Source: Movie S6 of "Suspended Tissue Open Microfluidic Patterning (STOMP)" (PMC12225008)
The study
The authors develop a removable open-channel device that patterns different cell and hydrogel mixtures along one free-standing tissue suspended between two PDMS posts (one flexible, one rigid), and use it to build heart and periodontal tissue models.

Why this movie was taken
It documents a control (non-fibrotic) engineered heart tissue made as three regions in fibrin gel. All regions were seeded with human iPSC-derived cardiomyocytes (WTC11) and unlabelled HS27a stromal cells at the same densities. HS5-GFP stromal cells were added only to the two outer regions, around the posts, and HS5-mCherry stromal cells only to the middle region. This is the GFP channel (green), so it reports the HS5-GFP stromal cells; cardiomyocytes carry no label, and mCherry cells are filmed in a separate movie. No electrical pacing was applied. Widefield epifluorescence in Tyrode's buffer; the methods give 20 frames per second for this imaging. Single panel; no clock or scale bar is visible in the frames supplied. Which end is the flexible post is not stated for this file.

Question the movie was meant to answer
Where are the GFP-labelled cells in the tissue, and what movement, if any, does the tissue show without pacing?

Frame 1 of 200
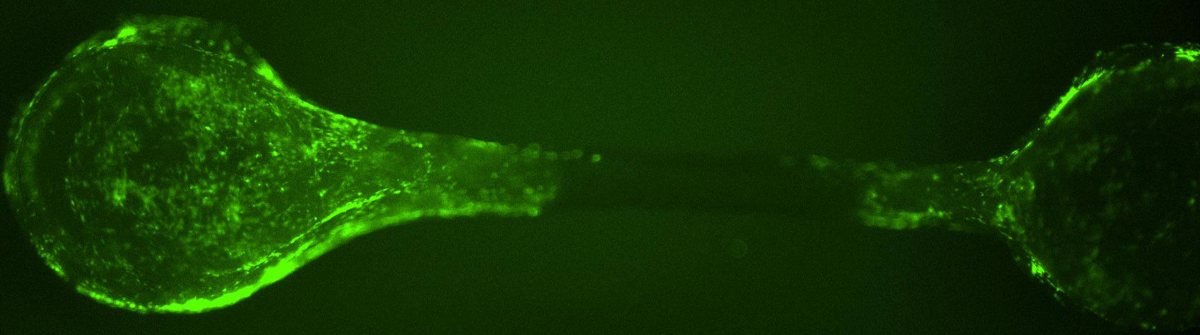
This engineered heart tissue is a strip of fibrin gel held between two posts, with stem cell-derived cardiomyocytes and unlabelled HS27a stromal cells throughout. Cardiomyocytes of this kind usually fire spontaneously. Gap junctions can spread each action potential from cell to cell, and the calcium-driven shortening that follows pulls on the posts, bending the flexible one. Stromal cells do not beat; they grip and remodel the fibrin, so here the HS5-GFP cells mark the outer regions and act as passive markers of any tissue motion. Without pacing, any beat must come from the cardiomyocytes themselves.

At this moment the HS5-GFP cells occupy both post regions and the adjoining arms of the strip, leaving a dark middle that should still hold cardiomyocytes, HS27a and HS5-mCherry cells. The borders are fairly abrupt, with only a few GFP cells trailing along one margin, so the populations have stayed largely separate. Around the fully visible post, GFP cells form dense bands along the tissue margin and elongated streaks parallel to it, probably aligned by tension along the free edge, although the thicker, curved rim also adds signal in widefield. The slim strip between broad ends fits a gel compacted by its cells. One frame cannot show whether the tissue is relaxed or contracting.

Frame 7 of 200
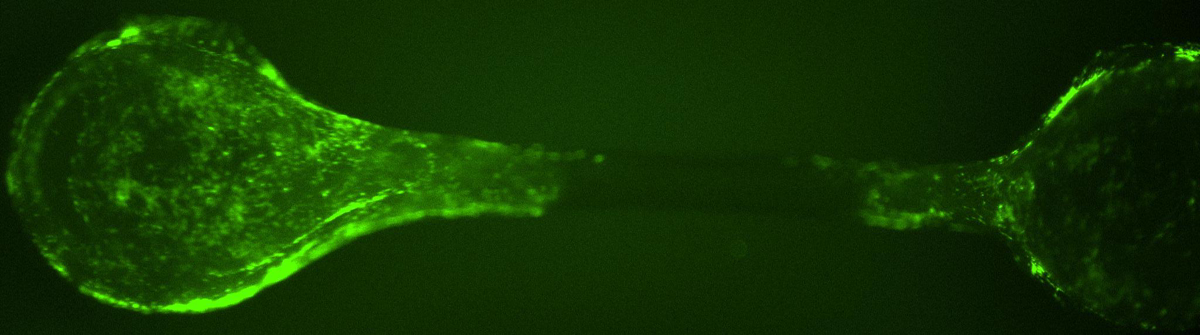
The cardiomyocytes have probably just begun a spontaneous beat. The tissue holds still for about a quarter of a second at 20 frames per second, so frame 1 shows it at rest between beats. Then, almost within one frame, the HS5-GFP cells around the fully visible post shift slightly toward the middle of the strip and smear along its long axis, because they travel during the exposure.

The GFP cells around the other post stay sharp and in place, but those in the arm beside it slide toward that post. A bumped stage would have moved everything together, whereas here both sides of the strip draw inward on the dark stretch and on the steadier post, so the tissue itself is shortening, and the moving end is probably on the flexible post. Since whole regions move together, the stromal cells are being carried, not crawling. Such an abrupt start fits an action potential spreading quickly through coupled cardiomyocytes and releasing calcium onto their myofilaments, though neither voltage nor calcium is imaged here.

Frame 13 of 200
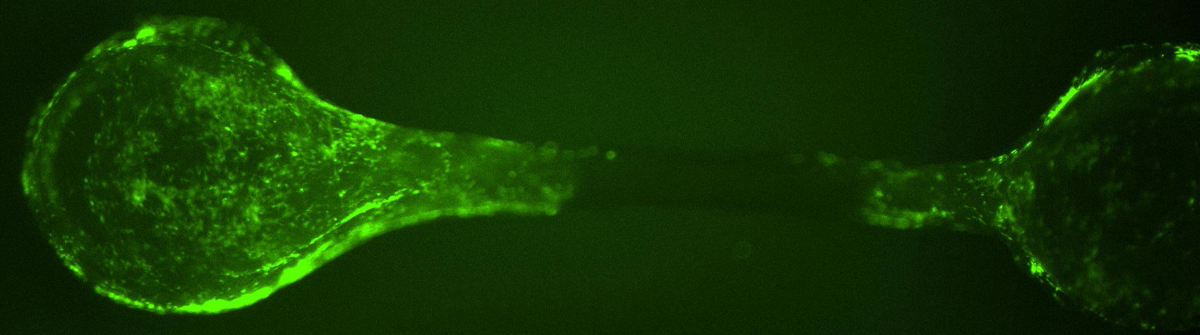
The cardiomyocytes carry the contraction to its peak at frame 12, a quarter of a second after the start, and by frame 13 relaxation has just begun, which supports the beat proposed earlier. The HS5-GFP cells around the fully visible post travel fastest in the first frames, slow and sharpen by 11 to 12, then slip back by about a twentieth of their path. This turnaround probably marks the point where active force meets the elastic pull of the bent post while calcium begins to fall, though neither is measured.

The outer rim, post region and arm of that end move by nearly equal amounts, and the GFP-poor middle narrows by about 5%. GFP cells in the arm near the other post slide toward that post, by nearly a third of the free end's travel, so this short arm shortens by a similar fraction of its length; only the post beside it stays put. Cardiomyocytes therefore shorten along the strip, with most of the absolute shortening in the longer middle. The short arm peaks a frame or two before the free end and by frame 13 has already given back about a third of its shift. The stromal cells keep their arrangement as they are carried.

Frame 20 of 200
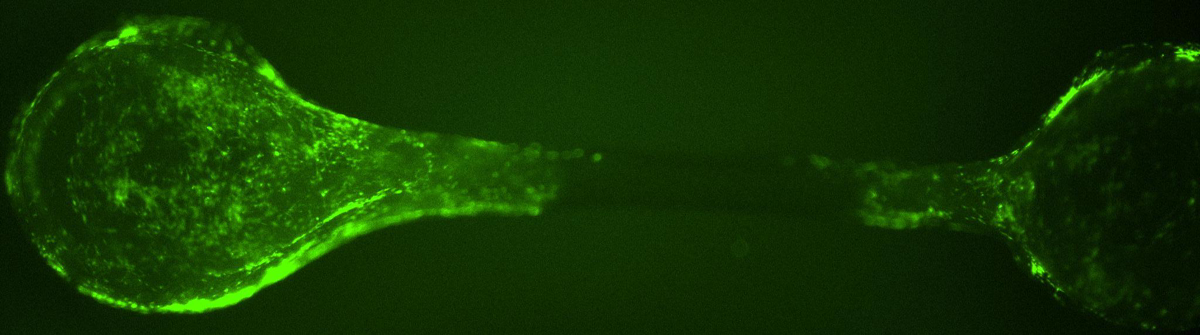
The cardiomyocytes are now relaxing, which completes the main part of the first beat. The HS5-GFP cells around the fully visible post move outward fastest over frames 14 to 17, where they smear along the strip, then slow and sharpen by frame 20. The dark middle re-widens by about 5%, roughly what it lost.

As calcium is pumped back into the sarcoplasmic reticulum and out of the cell, cross-bridges detach, and the bent post probably recoils and re-stretches the tissue. The slowing tail fits an elastic pull that weakens as the post straightens, with some residual tension or viscous drag, though none of these is measured.

GFP cells in the arm near the other post slide back toward the middle as that arm re-lengthens. They are half way home by about frame 14, some 0.1 seconds before the free end, and nearly home by 17. The two ends of the strip therefore relax slightly out of step, perhaps because excitation reached that arm first or because its tissue or anchor differs. The GFP cells keep their arrangement, again as passengers.

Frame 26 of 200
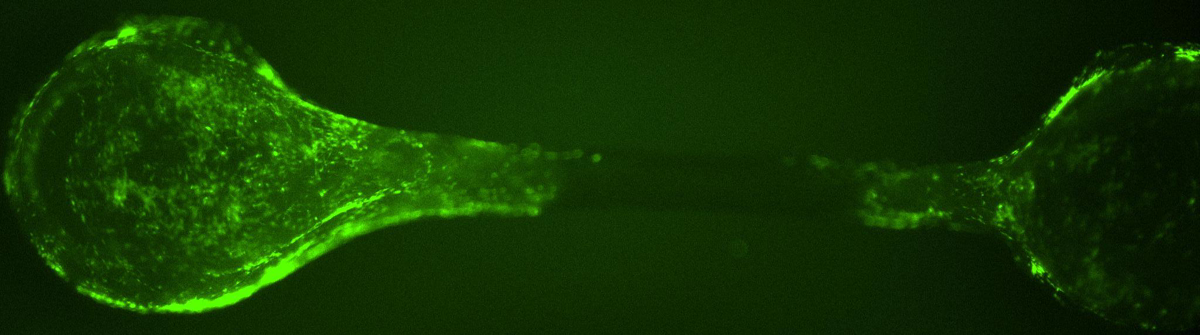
The tissue is finishing its relaxation and settling into the rest between beats. The HS5-GFP cells around the fully visible post creep outward only very slightly, mostly in the first few frames, then hold almost still and sharp. The GFP cells near the other post do not visibly move. This small residual movement extends the slowing tail seen earlier, and probably reflects the last cross-bridges detaching plus viscoelastic recovery of the fibrin and cells.

From onset to near-rest, the beat took about 0.7 seconds. No second contraction or local twitch follows over these 0.3 seconds, so no early extra beat is visible. The quiet need not mean electrical silence: iPSC-derived cardiomyocytes are typically immature, with weak inward-rectifier potassium current, and can drift toward threshold through pacemaker current and calcium release. That drift produces no shortening, so these passive GFP markers cannot report it. A beating rate must await the next contraction.

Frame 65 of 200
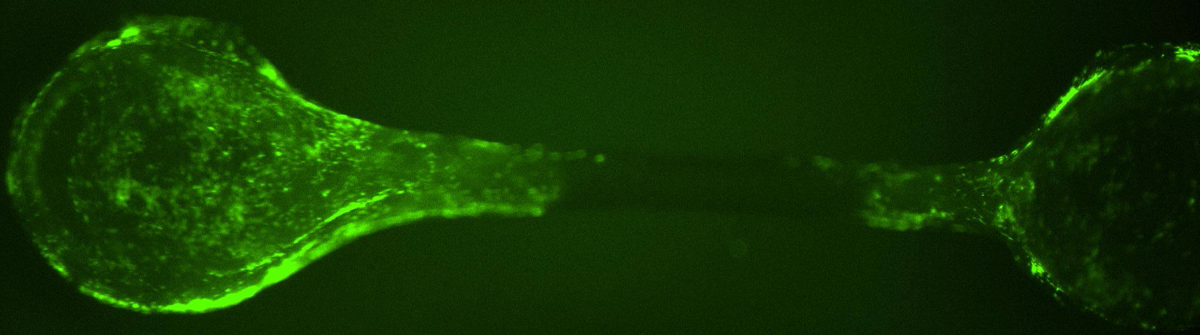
The cardiomyocytes are starting a third spontaneous beat. In frame 65 the HS5-GFP cells around the fully visible post smear and move slightly toward the middle, while the arm near the other post, ahead of them since frame 64, has already covered about half of a usual excursion toward its own, stationary post. That side of the strip leads, so excitation probably reached it first.

A second beat came in between, starting near frame 30 and peaking at 35 to 36. Its relaxation was not simple recoil. From about frame 42 to 47 the end around the fully visible post paused about a tenth of its travel short of rest, while the far end of its arm and the short arm by the other post were drawn slightly past rest, toward it. Recoil alone would not pull tissue both ways; cardiomyocytes in the arm beside the fully visible post were probably still contracting after the rest had relaxed, stretching their neighbours. They let go by about frame 52.

The two intervals are about 1.2 and 1.7 seconds, a mean rate near 41 beats per minute without pacing, so spontaneous firing is uneven. Late contraction at one end and early contraction at the other suggest that excitation started far from the fully visible post and reached it late, but no voltage is imaged.

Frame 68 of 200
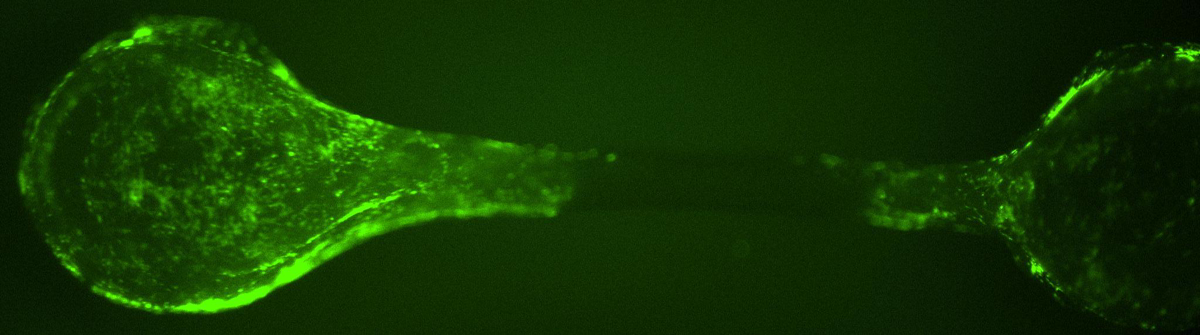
The cardiomyocytes are driving the rising phase of this third beat, about 0.15 to 0.2 seconds of shortening. The HS5-GFP cells around the fully visible post travel steadily toward the middle, fastest around frames 66 to 67, then with smaller steps and sharper outlines by frame 68. Cross-bridges are probably still cycling against a growing recoil force from the bending post; the peak of that end is not yet established.

The rim and arm of this end move almost equally, so that region is again mainly carried. Near the other post, GFP cells in the arm slide toward their own, nearly stationary post, about 40% as far as the free end, and by frames 67 to 68 they have almost stopped. That arm is therefore already close to fully shortened while the free end still advances, in keeping with its earlier start. The dark middle has narrowed by about 3–4%, so both stretches share the shortening.

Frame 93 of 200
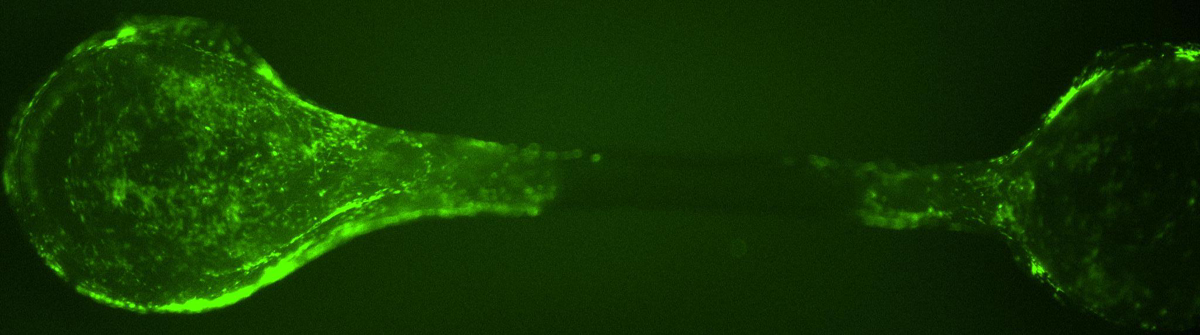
The cardiomyocytes pass the peak of this beat at about frame 70, relax, and leave the tissue at rest. The HS5-GFP cells around the fully visible post return fastest at frames 73 to 74, then linger: from about 76 to 80 they creep home while the arm near the other post is already back and is drawn slightly past its resting place, toward the middle. This repeats the late pull of the second beat, weaker and shorter, so cardiomyocytes in the arm beside the fully visible post probably again finish last and briefly stretch the relaxed tissue beyond them. Most of the strip has relaxed about 0.6 seconds after onset, this end only after 0.8.

At the peak the dark middle is about 5% shorter, as in the first beat, and the short arm near the other post loses a similar fraction, moving about a third as far as the free end while its post stays put. Cardiomyocytes therefore shorten comparably per unit length along the strip, only not quite at the same time.

By frame 93, 1.4 seconds after onset, no new beat has begun. This outlasts the 1.2-second interval and supports a slow, uneven spontaneous rhythm.

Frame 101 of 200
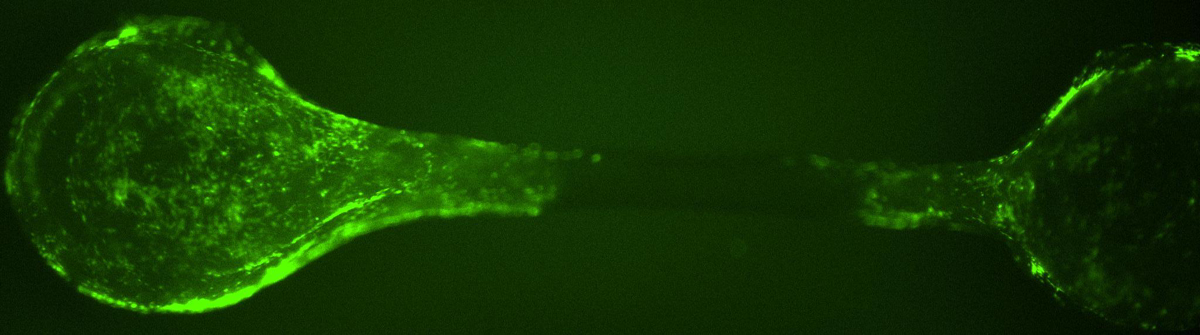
The cardiomyocytes have probably just begun a fourth spontaneous beat. The tissue stays almost at rest until frame 100, with the HS5-GFP cells sharp and fixed. In frame 101 those around the fully visible post shift a little toward the middle, together with their rim and arm, while the post region at the other end does not move. The step is small, but it has the same direction and place as the onsets at frames 7 and 65; the next frames must confirm it.

If so, about 36 frames, or 1.8 seconds, separate this onset from the last, about 33 beats per minute. This is close to the previous interval of about 1.7 seconds and longer than the first, about 1.2. Spontaneous depolarization probably took longer to reach threshold, through variable pacemaker current or calcium release, or because a different site fired first. The arm near the other post shows no clear head start here, unlike the third beat, which hints that excitation does not always begin in the same place.

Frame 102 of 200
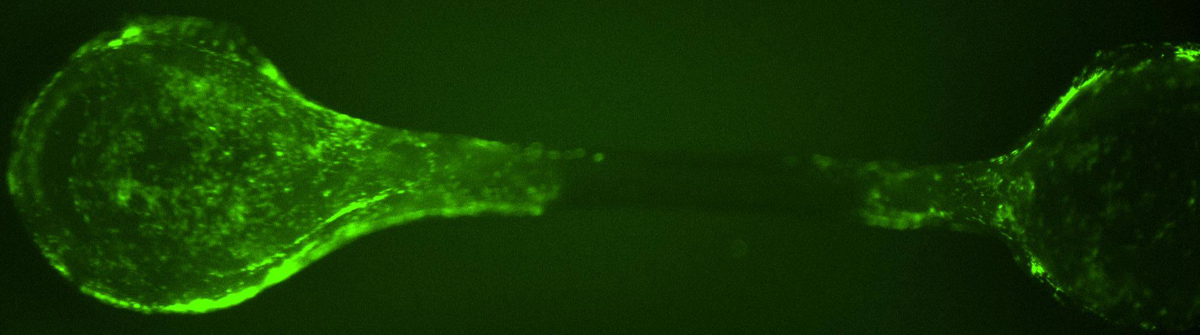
The cardiomyocytes are now clearly shortening, which confirms that the small step in frame 101 began a fourth spontaneous beat and supports the 1.8-second interval. In this one frame, 0.05 seconds, the HS5-GFP cells around the fully visible post move further toward the middle and smear along the strip; those in the arm near the other post slide toward that post, which itself stays fixed. Calcium is probably still binding troponin and recruiting cross-bridges, so force is outrunning the post's recoil.

The dense marginal band and scattered interior cells around the fully visible post shift as one block, so there is little local shortening where the tissue wraps the post, which resists deformation. The far end of that arm lags the block slightly, so the arm itself is shortening, while the dark middle has hardly narrowed yet. Cardiomyocytes were seeded at the same density throughout; those around the post may be tensing nearly isometrically, while the slimmer arms at both ends shorten and carry the free end inward. GFP motion cannot measure that local force.

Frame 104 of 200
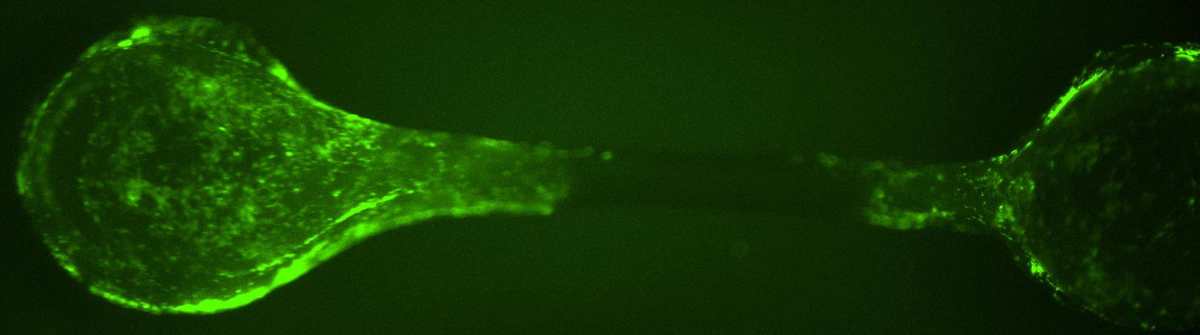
The cardiomyocytes keep shortening through the rising phase of the fourth beat, and the peak has not come yet. The HS5-GFP cells around the fully visible post advance toward the middle by nearly equal steps in frames 103 and 104, so active force is probably still outpacing the rising recoil of the bent post.

GFP cells in the arm near the other post slide toward that post, about 40% as far as the free end travels, while those around the post itself stay fixed. Since every tissue point between the posts is pulled toward the firmer anchor, displacement fades toward it, and both the dark middle (about 2% narrower) and this short arm shorten. This supports contraction shared along the strip, as in the third beat. The short arm is already slowing while the free end is not, so it runs about 0.05 seconds ahead. In other engineered heart tissues, paced excitation travels longitudinally at roughly 20–40 cm per second (PMC13710728), too fast to resolve across a strip of about a centimetre at 0.05 seconds per frame. A visible offset therefore means slower spread, unequal contraction speed or unequal load, which these markers cannot tell apart in one beat.

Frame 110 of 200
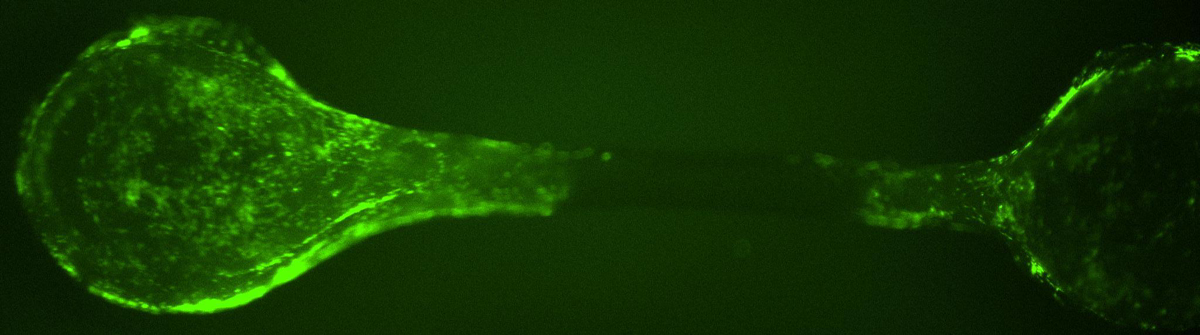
The cardiomyocytes pass the peak of the fourth beat and begin to relax, so the tissue is about as short now as at frame 104 but moving the opposite way. The HS5-GFP cells around the fully visible post take progressively smaller steps inward, are sharpest and almost still at frames 106 to 107, then move outward from 108, gaining speed and smearing again by 110. The turnaround comes 0.25 to 0.3 seconds after onset, as in the first beat, so the longer preceding rest has not obviously changed the time to peak.

Calcium is probably already being cleared, so cross-bridge force falls below the post's recoil. The arm near the other post turned back first: its GFP cells have slid most of the way to their resting place, although the free end is only about a third of the way home and nearly where it was at frame 104. The remaining shortening is therefore mostly in the dark middle, about 4% narrower now against 2% at frame 104. The short arm relaxes about 0.1 seconds ahead of the free end, through earlier activation, faster relaxation or softer tissue.

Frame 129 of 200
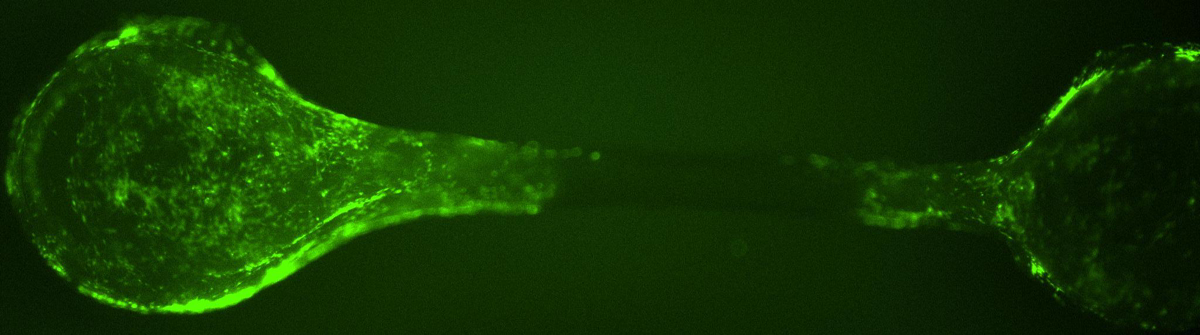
The cardiomyocytes finish relaxing from the fourth beat, and a few of them are already contracting again. The HS5-GFP cells around the fully visible post cover most of their outward path by frame 113, creep until about 118, then rest. From onset to near-rest takes roughly 0.7 to 0.8 seconds, close to the first beat. Cross-bridge force has probably fallen away as calcium was cleared, letting the bent post recoil, with slow viscoelastic recovery behind the creep. The dark middle re-widens by about 4%; the arm near the other post had nearly regained its length by frame 110.

From frame 126 to 129 the end around the fully visible post creeps inward again, by nearly a tenth of a full beat's travel, while the far end of its arm and the arm by the other post are drawn slightly the opposite way, toward it. Only the arm beside the fully visible post becomes shorter. Its cardiomyocytes are therefore probably contracting alone, pulling their post and stretching the still-resting strip, as early-activated heart wall stretches its late neighbours (PMC10716988). In the second and third beats this same arm let go last; here it acts before the others. Whether this local pull is the start of a fifth beat or fades out is not yet clear.

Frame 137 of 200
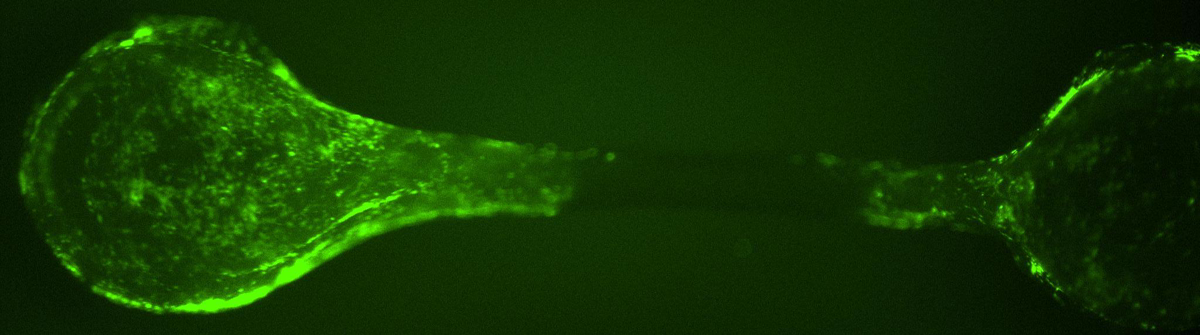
The cardiomyocytes of the whole strip fire the fifth beat, carry it through its peak and begin to relax. Following the local pull beside the fully visible post, the HS5-GFP cells there speed up abruptly in frame 130, advance fastest in 131 to 132, sharpen and nearly stop over 134 to 136, then slip outward by 137. The local contraction therefore led straight into the full beat, probably because excitation began in that arm and needed about 0.2 seconds to recruit the rest. The turnaround, 0.25 seconds after the abrupt start, matches earlier beats, so calcium release and clearance probably follow a similar course once the strip is excited.

GFP cells in the arm near the other post again slide toward it, about a third as far as the free end travels, and the dark middle becomes about 5% narrower at the peak. This time that arm rises in step with the free end instead of ahead of it, as expected if excitation came from the opposite side.

The interval between abrupt onsets is about 1.4 seconds, or 42 beats per minute, between the earlier values. Spontaneous firing varies from beat to beat, averaging about 39 per minute since the first onset.

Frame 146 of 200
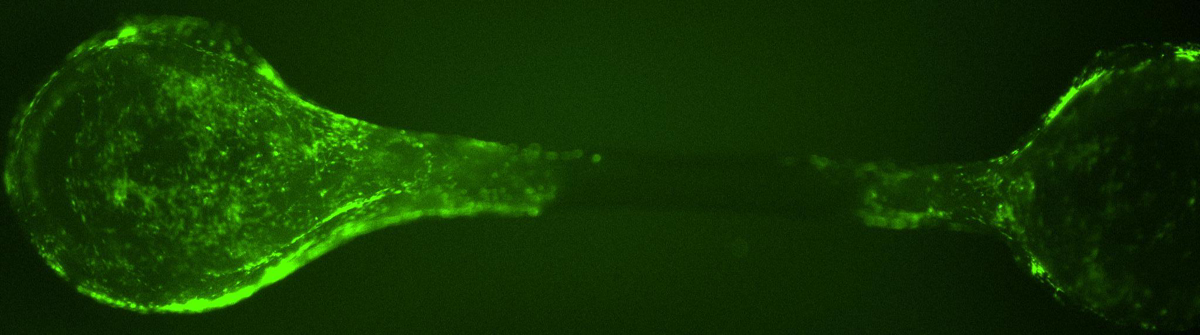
The cardiomyocytes are relaxing and the tissue has almost regained its resting length, completing the fifth beat about 0.8 seconds after its abrupt onset. Irregular firing has not obviously changed how long each full contraction lasts.

The HS5-GFP cells around the fully visible post cover about half their outward path by frame 139, smearing along the strip, then slow and sharpen from 141 and barely move after 143. The remaining distance roughly halves every two frames, or 0.1 seconds. Such a fading return fits the bent post recoiling against viscous drag from cells and fibrin while the last cross-bridges detach, but these markers cannot separate drag from calcium clearance.

GFP cells in the arm near the other post slide back toward the middle almost in step with the free end, each a little over or just short of half way home near frames 138 to 139, and the dark middle re-widens by about 4%. The lead of roughly 0.1 seconds seen in the fourth beat has therefore shrunk to about 0.03. A fixed property of that arm, such as softer tissue or a firmer anchor, would not change between beats, so the order of activation probably does.

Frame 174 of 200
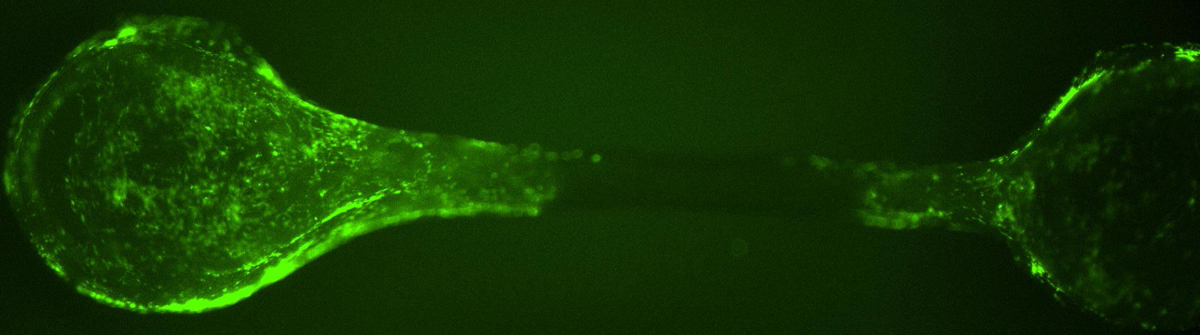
The cardiomyocytes fire and complete a sixth spontaneous beat, then return to rest. The HS5-GFP cells around the fully visible post creep inward slightly over frames 150 to 151 while the arm near the other post is drawn a trace the opposite way, a shorter, weaker version of the local pull before the fifth beat. The full beat follows from about frame 152: the cells are smeared and well inward by 155, peak at 157 to 158, are returning by 160, nearly back by 165 and at rest by about 170. Full contraction lasts roughly 0.7 to 0.8 seconds, as before.

This interval is about 1.1 seconds, so short intervals recur. The last three shorten from 1.8 to 1.4 to 1.1 seconds, perhaps through faster pacemaker depolarization, but three are too few to establish a trend.

GFP cells in the arm near the other post are much closer to their resting place at 160 than at 155, although the free end is further in at 160, so that arm again re-lengthens about 0.1 seconds ahead. Its lead thus returns after nearly vanishing in the fifth beat. The resting tissue keeps its length and GFP pattern, so beating leaves no visible lasting deformation.

